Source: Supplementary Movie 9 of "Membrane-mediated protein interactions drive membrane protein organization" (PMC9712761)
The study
The authors use high-speed atomic force microscopy (HS-AFM) to film unlabelled molecules of the E. coli water channel Aquaporin-Z (AqpZ) in supported lipid bilayers of controlled thickness, and ask how the membrane affects their assembly and oligomerization.

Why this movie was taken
AqpZ is normally a tetramer. The W14A mutant carries one substitution at the interface between protomers, meant to weaken it. Protein-packed 2D arrays were adsorbed to mica and supplied with lipid of 20-carbon chains (C20), forming a continuous bilayer around them. The view is one region at array edges. There is no fluorescence: colour shows height, brighter being higher. Arrays contain molecules in both orientations; the extracellular face protrudes about 1.5 nm, the cytoplasmic face about 1 nm. Freely diffusing molecules are too fast to resolve and appear as streaks in scan lines. Single panel, 1 frame/s, printed clock 0 to 101 s, scale bar 20 nm. Frames were aligned afterwards.

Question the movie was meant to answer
What oligomeric states do AqpZ-W14A molecules at the array edges have in this bilayer, and do these change over time?

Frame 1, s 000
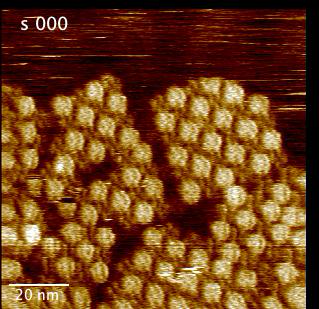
AqpZ-W14A molecules here are packed into two-dimensional arrays that border a continuous, fluid C20 bilayer. Each AqpZ protomer is a membrane-spanning channel with its own water pore. Four normally assemble into a tetramer, held together by protein-protein contacts and influenced by how well the surrounding lipid matches their hydrophobic surface. Replacing the bulky tryptophan 14 with alanine removes side-chain contacts at the protomer interface, so the movie asks whether molecules with few neighbours at the edges stay whole, lose protomers or regain them.

At the start the arrays are largely ordered but ragged. The tall particles, roughly 6-7 nm wide, are extracellular faces, and the lower material between them fits the cytoplasmic faces of oppositely oriented neighbours. Most tall particles are compact and rounded, with a hint of lobes, as expected for tetramers. Lipid-filled gaps interrupt the lattice, giving molecules inside it exposed flanks too. Beside one gap, a few particles look small or truncated; they could be incomplete oligomers, but streaks and a dropout in the scan lines there leave molecular motion or tip disturbance equally possible. In the open membrane, streaks without resolved particles are consistent with freely diffusing protein, whose oligomeric state cannot be read. One frame cannot show exchange.

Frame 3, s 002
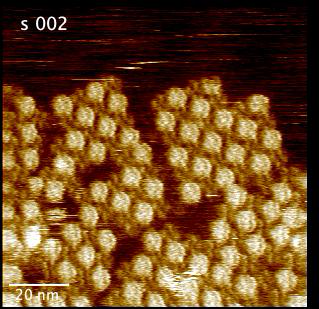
An edge molecule has left the array. The bright, full-sized AqpZ-W14A particle on the outer margin of the right-hand array is gone by s 001, and at s 002 its site is still an open notch at membrane height, while its extracellular-face neighbours hold their lattice positions. Edge molecules have fewer lattice contacts, so release into the fluid C20 bilayer is the likely cause. It happened within about one frame with no partial particle seen, so the molecule may have detached as a whole tetramer, or dissociated too quickly to resolve. This is unbinding from the array, not evidence of protomer loss.

Around the inner gap on the left, one particle stays compact and noticeably smaller than its neighbours, making it a better candidate for an incomplete oligomer. The particle beside the former dropout keeps changing outline and streaking, which now favours a loosely held, mobile molecule over a single tip disturbance. Most other particles remain whole-looking.

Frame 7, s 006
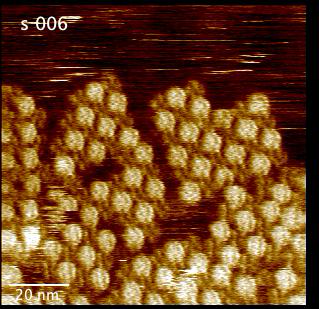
Individual AqpZ-W14A molecules are now changing while still in the array, in two different ways. In the right-hand array, the molecule in the notched upper margin drops to little more than half its former height at s004 and stays low, just after its two outer neighbours have left. Its outline keeps the full width of a tetramer, so tilting or sinking of a poorly supported molecule is likelier than protomer loss, though replacement by another molecule is possible. Another, deeper beside the inner gap, instead loses one side at s005 while the rest stays fairly tall, shrinking from about 28 to 17-19 square nm. A missing protomer, through the weakened interface, is plausible here, though a fixed tilt could look similar.

Unbinding continues: the top particle of the right array leaves by s003 and a left-array edge particle by s004. At the central gap, a whole-looking particle vanishes by s005 as one appears about 6 nm away, probably a hop across lipid. Around the left gap, loosely held molecules keep shifting and streaking; the small particle there is now dimmer and less distinct, so its state remains unclear.

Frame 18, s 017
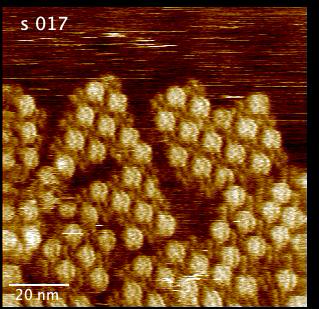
An AqpZ-W14A molecule bordering the central gap has gone from whole to about half width without leaving the array, the clearest candidate yet for protomer loss at the weakened interface. It is full-sized through s014 and narrow from s015 to s017. The side facing the lipid is missing, while the side held by the lattice stays in place. That fits a tetramer losing about two protomers, although tilt could contribute and no protomer was seen departing. In the right-hand array, the inner-gap molecule still lacks one side about 11 s on, which favours a stable incomplete oligomer; the notch molecule stays low but full-width.

The left-array edge site vacated at s004 captures a narrow particle at s008, about 4 nm across where a whole molecule measures 6 nm. Only its lattice-facing part is resolved until it leaves by s015, so it is probably an incomplete oligomer supplied by the bilayer, or a tilted tetramer.

Whole molecules also exchange. The one on the right side of the central gap is gone by s011, and by s012 a full-sized particle occupies the opposite edge, about 13-14 nm away, either rebound or newly captured. Around the left gap, streaking gives way to several resolved particles, so mobile molecules have probably docked.

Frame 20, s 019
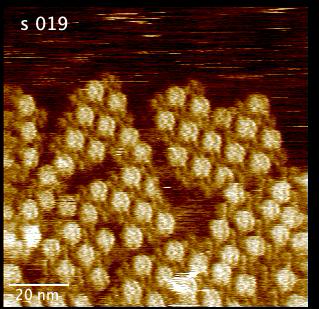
The arrays are in a quiet phase: no resolved edge molecule leaves over these 2 s. The half-width AqpZ-W14A molecule beside the central gap stays narrow in every frame, with its lattice-held side in place, and the molecule by the inner gap of the right-hand array still lacks one side. This persistence strengthens the case that both are stable incomplete oligomers, since wobble should vary from frame to frame, although a fixed tilt remains possible. Neither has visibly regained protomers. The notch molecule also stays low, but at full width, so it adds little to the case for protomer loss.

Around the left gap, the molecules that docked earlier are settling into rounder, steadier particles. The small one looks broader at s019, but streaks cross it, so motion or a molecule being exchanged is as likely as protomer gain. In the left array, a low site bordering the inner gap shows tall signal in only a few scan lines at s019, probably a molecule visiting too briefly to be resolved. The lower bright, streaked patch is too unstable to assign an oligomeric state.

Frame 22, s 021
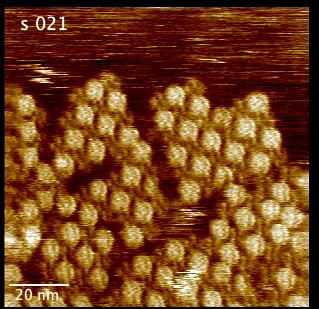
A whole-looking AqpZ-W14A molecule has crossed the central gap again. It stays on the left edge through s 020, then that site is empty at s 021, when a full-sized particle sits about 14 nm away against the right-hand array. This roughly reverses the move seen by s 012, so the gap probably holds a molecule that unbinds, diffuses through lipid and rebinds as a whole tetramer, though replacement by another molecule is possible. Streaks just below the new site show fast motion in the gap, either of this molecule or of a second one.

Within the lower right-hand array, another molecule changes in place: full-sized at s 019, it is narrow and incomplete at s 020 and s 021 among mostly whole neighbours. Protomer loss is plausible, but two frames cannot exclude tilt. The half-width molecule and the two earlier reduced molecules have not recovered. Near the left gap, the formerly streaked molecule is now round and steady, while two neighbours look lower, too briefly to assign a state.

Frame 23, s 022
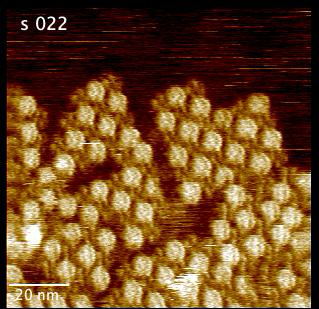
No resolved AqpZ-W14A molecule leaves the arrays in this second, but the outermost one on the right-hand array may be changing in place. It was tall and full-width at s 021. At s 022 its lipid-facing upper and right sides are lower, while the part toward the lattice stays higher, and its inner neighbours stay whole. Losing protomers from the exposed side would look like this, but so would tilting of a molecule with few contacts, and one frame cannot decide.

The reduced molecule in the neighbouring notch remains low, with an uneven, two-part outline. The half-width molecule beside the central gap and the narrow one in the lower array also persist, which modestly favours incomplete oligomers over momentary wobble.

The whole-looking molecule that crossed the central gap stays docked while fainter streaks continue below it, so a second mobile molecule is now the likelier source.

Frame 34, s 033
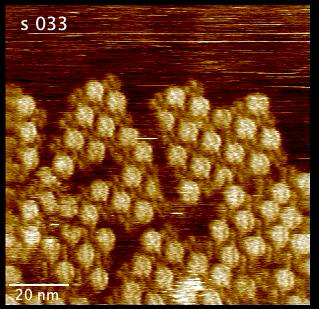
An AqpZ-W14A molecule inside the lower-left array has lost one lobe without leaving. It is tall and round through s025, fluctuates at s026-027, and from s028 is a smaller, heart-shaped particle with a notch on one side. Three lobes where four are expected suggest a trimer, although a lasting tilt could look similar.

A whole-looking molecule has also switched arrays at the central gap. It holds the left bank through s030; at s031 that site is empty lipid and a full-sized particle is docked about 6-7 nm away on the lower array, where it stays at s033. One molecule probably unbound and rebound as a tetramer, although capture of another is possible.

The outermost molecule of the right-hand array is full-width again by s027, so tilt now seems likelier than lasting protomer loss. The narrow molecule in the lower array stays about 4 nm across through s026 and is abruptly full-width at s027, but is low again at s033, so lasting recovery is unproven. The half-width molecule and the open crescent beside the right array's inner gap persist. At that array's left flank, another molecule has lost its lipid-facing side only at s033, too recent to judge.

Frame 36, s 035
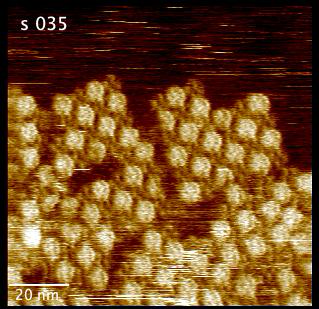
A whole AqpZ-W14A molecule has docked on the left-hand array. Its upper-left margin, facing the narrow lipid channel, has no tall particle through s 034, then holds a round, full-sized one at s 035, in register with the lattice. No partial particle precedes it, so the bilayer probably supplied a ready-made tetramer, although assembly within one second cannot be excluded. Capture thus opposes the losses seen earlier: the edge exchanges molecules both ways.

The truncated molecule on the left flank of the right-hand array stays narrow at s 034 and s 035, making protomer loss more plausible, though a fixed tilt would look similar. The half-width molecule and the crescent also persist. At the right bank of the central gap, another molecule is full-sized at s 033 but narrower by s 035, too recent to assign.

In the lower array, ordinary-sized particles become visible where the bright streaked patch was, so it was probably loose material over the lattice. Scan disturbance there makes other apparent height gains unreliable.

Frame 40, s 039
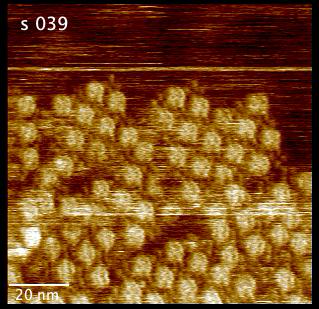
A half-width AqpZ-W14A molecule has become whole and stays so. The one in the lower array, narrow or low in earlier frames, is full-sized from s037 to s039 at its original place in the lattice. Protomers regained across the weakened interface would explain this, but replacement or righting of a tilted molecule would too.

A whole-looking molecule has moved back across the central gap's lower-left channel. It stays on the lower array through s037. At s038 that site is empty and a full-sized particle sits about 6 nm away on the left bank, where it remains at s039, reversing the switch seen by s031. Repeated use of the same two sites suggests weak edge contacts and rebinding of an intact tetramer, though replacement is possible. The molecule captured by the left-hand array at s035 is still docked.

At the gap's right bank, the molecule that narrowed by s035 is broad again by s037, then at s038 stands well above its neighbours. Tilting, lifting or loose material explains that better than protomer exchange, which should not raise it above a whole tetramer. The half-width molecule beside the gap stays narrow through s038; scan disturbance blurs it and the crescent at s039.

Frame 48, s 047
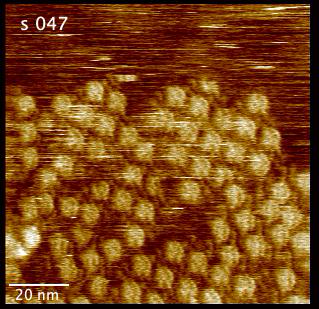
An AqpZ-W14A molecule with few neighbours regains its height when its edge site is reoccupied, then loses it again. Beside the right-hand array's upper notch, a particle has bound to the margin by s042 and stays through s047. In the same interval the low molecule in the notch stands as tall as a whole tetramer, from s042 to s044, before sinking by s046; streaks make s047 unreliable. Because it kept a full-width outline while low, tilting or sinking that a neighbour can partly correct is likelier than loss and regain of protomers, although replacement remains possible.

The newly bound particle is narrower than a tetramer, about 3.5 nm by 5.5 nm rather than 6 by 6 nm. It is probably an incomplete oligomer captured from the bilayer, though a tilted tetramer with few contacts could look similar. The half-width molecule beside the central gap and the heart-shaped one in the lower-left array remain reduced.

In the lower-left array, several molecules shift together by about 2-4 nm between s046 and s047 while staying resolved. This local lattice slippage suggests weak packing contacts, not protomer loss.

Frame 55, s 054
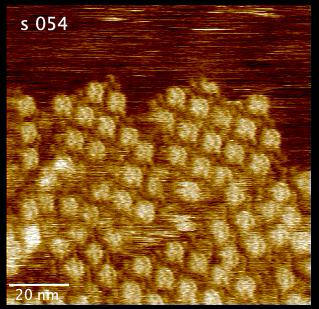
Another AqpZ-W14A molecule has lost one side in place. On the lower bank of the left gap, a molecule that was whole-looking through s046 is low on its lipid-facing side from s047 and in every frame to s054, while its lattice-held part is better preserved. Protomer loss at an exposed flank fits, and it began as the nearby lattice slipped, so strain from that shift may have contributed; a fixed tilt remains possible.

A whole-looking molecule has left the central gap's lower-left bank. It stays docked through s053, but at s054 its site holds only streaks, and a truncated particle sits about 16-17 nm away in the lipid. This is probably the same molecule moving during the scan, so its cut-off outline is not evidence of protomer loss.

In the open bilayer, a roughly tetramer-sized molecule is resolved only at s053, probably pausing briefly, which supports a mobile pool containing whole tetramers.

The right-hand array's upper-notch molecule is tall from s049 to s053 and lower at s054, with the narrow particle still bound beside it. It is tall far more often than before that neighbour docked, so support from the edge site probably sets its height. The half-width molecule persists.

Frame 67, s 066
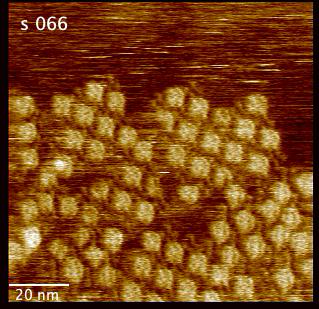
A whole AqpZ-W14A molecule in the lower-left array becomes reduced in place. It is round and full-sized in most frames to s063, dims from s064, and by s066 is low and clearly smaller than its neighbours. It is close to the heart-shaped molecule, so incomplete oligomers may be clustering where the lattice slipped, but only one frame shows the full change.

A whole-looking molecule has rebound on the central gap's lower bank. By s056 a full-sized particle occupies the edge about 12 nm from the truncated one seen in the lipid at s054, and it remains through s066. This supports a tetramer caught moving rather than a fragment, though replacement is possible. Just below the left gap, another molecule appears about 8 nm from its site at s060 and the original site is empty; at s061 the site is refilled, probably by the same molecule hopping back.

The narrow particle on the right array's upper margin holds through s060 but is gone at s061. It never visibly became a tetramer, so this probably incomplete oligomer most likely returned to the bilayer. The notch molecule beside it is low again in most frames. The half-width molecule and the crescent persist, favouring long-lived incomplete oligomers, although fixed tilt remains possible.

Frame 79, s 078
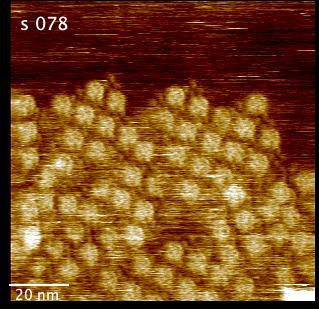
Whole-looking AqpZ-W14A molecules keep exchanging between weak docking sites around the central gap. The right-bank molecule is gone at s067, when a full-sized particle sits about 11 nm away at the lower bank. At s069 that particle has gone and the right-bank site is refilled, where it stays. One tetramer probably crossed the lipid and returned after about 2 s, though replacement is possible. At s071 another lower-bank molecule is lost as a whole one appears about 6 nm away on the left bank and remains to s078. This resembles the earlier short switches and again shows no fragment.

The half-width molecule stays narrow through these exchanges, at least until streaking blurs it at s078. Its failure to fill beside mobile tetramers favours a long-lived incomplete oligomer, although fixed tilt remains possible. The molecule reduced by s066 in the lower-left array also stays small, but raised background hides its exact shape.

On the gap's right bank, the molecule that had stood tall around s038-046 is unusually tall again from s069. Loose material or lifting is likelier than protomer gain, which should restore width without exceeding its neighbours' height.

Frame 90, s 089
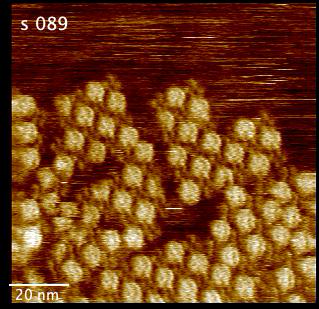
With the background clear again, incomplete-looking AqpZ-W14A molecules stand out among whole tetramers. In the lower-left array, the heart-shaped molecule and the one that became small by s066 both show small, roughly triangular outlines, as expected for trimers, and the molecule on the left gap's lower bank still lacks its lipid-facing side. The half-width molecule and the crescent also persist. On the left-hand array, the outer molecule captured at s035 loses its lipid-facing side at s084 and stays about 4 nm wide, so protomer loss or fixed tilt is plausible.

Just below the left gap, the molecule that hopped at s060 moves again. It is full-sized through s086; at s087 its site is a dark lipid hole with streaks beside it, at s088 one particle lies about 5 nm away, and at s089 two small pieces lie at and beside the site. A tetramer moving between the two places during the scan would be recorded this way, so splitting is possible but not required.

The right-hand array erodes: the notch molecule is gone at s079 and the outermost, still whole at s088, by s089. The unusually tall molecule returns to ordinary height by s081, which fits loose material or lifting.

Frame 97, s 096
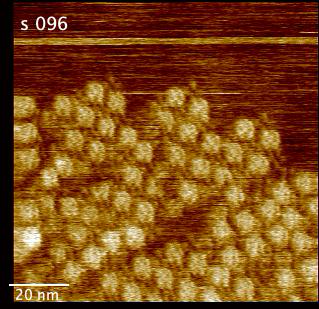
A narrow AqpZ-W14A molecule on the left-hand array has left, and a whole one has taken its place. The outer molecule facing the narrow channel is still truncated at s089. Its site is empty from s090 through s092. At s093 only part of a particle is recorded there, cut off along a scan line as if it were arriving or leaving during the scan, and a round, full-sized one occupies the site from s094 to s096. The empty interval argues against simple untilting. More likely, a weakly held, possibly incomplete oligomer unbound and the bilayer supplied a tetramer, although the same molecule could have returned whole.

The loosely held molecule just below the left gap streaks at s090-091, is whole-looking at its own site by s092, is missing at s095 and is back at s096. Reassembly remains possible, but a tetramer hopping is simpler.

The left gap's lower-bank molecule and the two triangular molecules in the lower-left array stay incomplete through s094. The half-width molecule still looks narrow, but raised background at s095-096 makes fine outlines unreliable, and the apparent filling of the narrow channel then is part of that background.

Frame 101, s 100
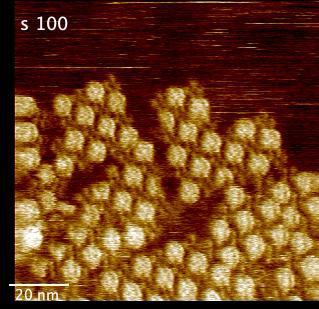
No resolved AqpZ-W14A molecule leaves the outer margins over these 4 s. The whole molecule that docked beside the narrow channel by s094 stays in place. At s100 the raised background clears, and reduced molecules can be judged again.

Six remain reduced: the half-width one beside the central gap, about 85 s after it narrowed; the open crescent in the right-hand array; the narrow one on that array's left flank; the one on the left gap's lower bank, missing its lipid-facing side; and the heart-shaped and triangular ones in the lower-left array. All but the crescent looked whole at some point after s010, so they changed in place. Long-lived incomplete oligomers fit best, though a fixed tilt cannot be excluded.

The loosely held molecule just below the left gap is whole-looking from s096 through s099, then at s100 only a low, flattened remnant lies at its site. Since it has hopped away and returned before, it probably left or moved during the scan; protomer loss is possible, but one frame cannot decide.

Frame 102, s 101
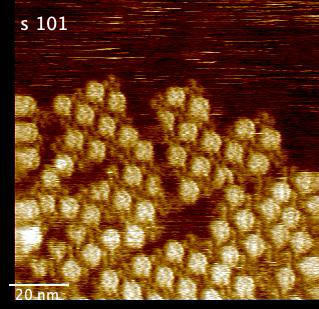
The AqpZ-W14A molecule below the left gap is whole again: the low, flattened remnant at s100 is a round, full-sized particle at s101, at nearly the same site. Recovery within one frame makes movement during the scan likelier than protomer loss and regain. Its neighbours along the gap also shift slightly and look rounder, as expected for loosely held molecules.

The outer margins lose no resolved molecule, while streaks in the open C20 bilayer show that a mobile pool persists. The half-width molecule beside the central gap, the open crescent, the narrow left-flank molecule, the notched one on the left gap's lower bank and the heart-shaped and triangular ones in the lower-left array all remain reduced.

Over the movie, most edge molecules stay whole-looking and many seem to exchange as intact tetramers. A minority become reduced in place, most of them for tens of seconds, probably as incomplete oligomers made possible by the weakened interface. One, in the lower array, went from half-width to whole and stayed whole, so oligomeric state may be reversible, but no protomer was seen leaving or joining, and tilt or replacement remain alternatives.

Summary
AqpZ-W14A channels, mostly whole-looking tetramers, sit in arrays held by weak contacts beside a fluid C20 bilayer. Molecules with exposed flanks either exchange with the membrane or change in place. Edge molecules left the outer margins within about 1 s (s 001-004). Whole ones repeatedly appeared to cross the central gap (s 005, 012, 021, 031, 038, 054-056, 067-069, 071), and new ones docked at the left array's edge at s 035 and s 094.

Meanwhile, several became reduced without leaving: one by the right array's inner gap (s 005), one beside the central gap (s 015), one in the lower-left array (s 026-028), one on the right array's left flank (s 033), one on the left gap's lower bank (s 047) and a second in the lower-left array (by s 066). All six were still reduced at s 101. Another, in the lower array, was half-width from s 020 to s 026 and lastingly whole from s 037. The upper-notch molecule instead changed height at full width and was gone at s 079. Removing tryptophan 14 probably lets some tetramers lose protomers, while most remain intact.

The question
This movie answers it partly. Most edge molecules look like tetramers, about 6 nm across. A minority look incomplete in two ways: half-width particles about 4 nm across, as expected for roughly two protomers (central gap, right array's left flank), and crescent, heart-shaped or triangular ones, as expected for three (right array's inner gap, left gap's lower bank, two in the lower-left array). Narrow particles also occupied edge sites, at s 008-014 and s 042-060 after docking, and at s 084-089 after a docked whole molecule changed.

Apparent state does change over time. Whole to reduced occurred within about a second at s 015 and s 033, and half-width to whole in the lower array, first at s 027 and lastingly from s 037. However, exact protomer numbers are uncertain, no protomer was seen leaving or joining, and tilt or replacement could explain some changes. The oligomeric state of freely diffusing molecules cannot be read.

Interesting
1. At the half-width, left-flank and left-gap molecules, the lipid-facing side is lost while the lattice-held side stays. Neighbours may stabilise the protomers they touch. Confidence: moderate, since tilt could look similar. Averaging many edge molecules by number of neighbours, with wild-type controls in the same lipid, would test this.

2. Reduced states were mostly long-lived: the half-width molecule stayed unrepaired for about 85 s although whole molecules moved nearby, whereas a similar one in the lower array became whole within about 17 s. Free protomers may be scarce, or lattice contacts may decide whether a remnant is repaired or replaced. Confidence: low to moderate. Varying protein density and measuring repair times would test it, as would single-molecule photobleaching of labelled protein to count subunits in the mobile pool.

3. The upper-notch molecule dropped to just over half height, at full width, once its outer neighbours had left. It was tall in 11 of the 19 frames while a particle was bound beside it (s 042-060), but in only 3 of 55 other frames after s 004. Edge contacts may hold a tetramer upright. Confidence: moderate for the association, low for the cause, from one site. Comparing height with neighbour occupancy at many edge sites would test it.

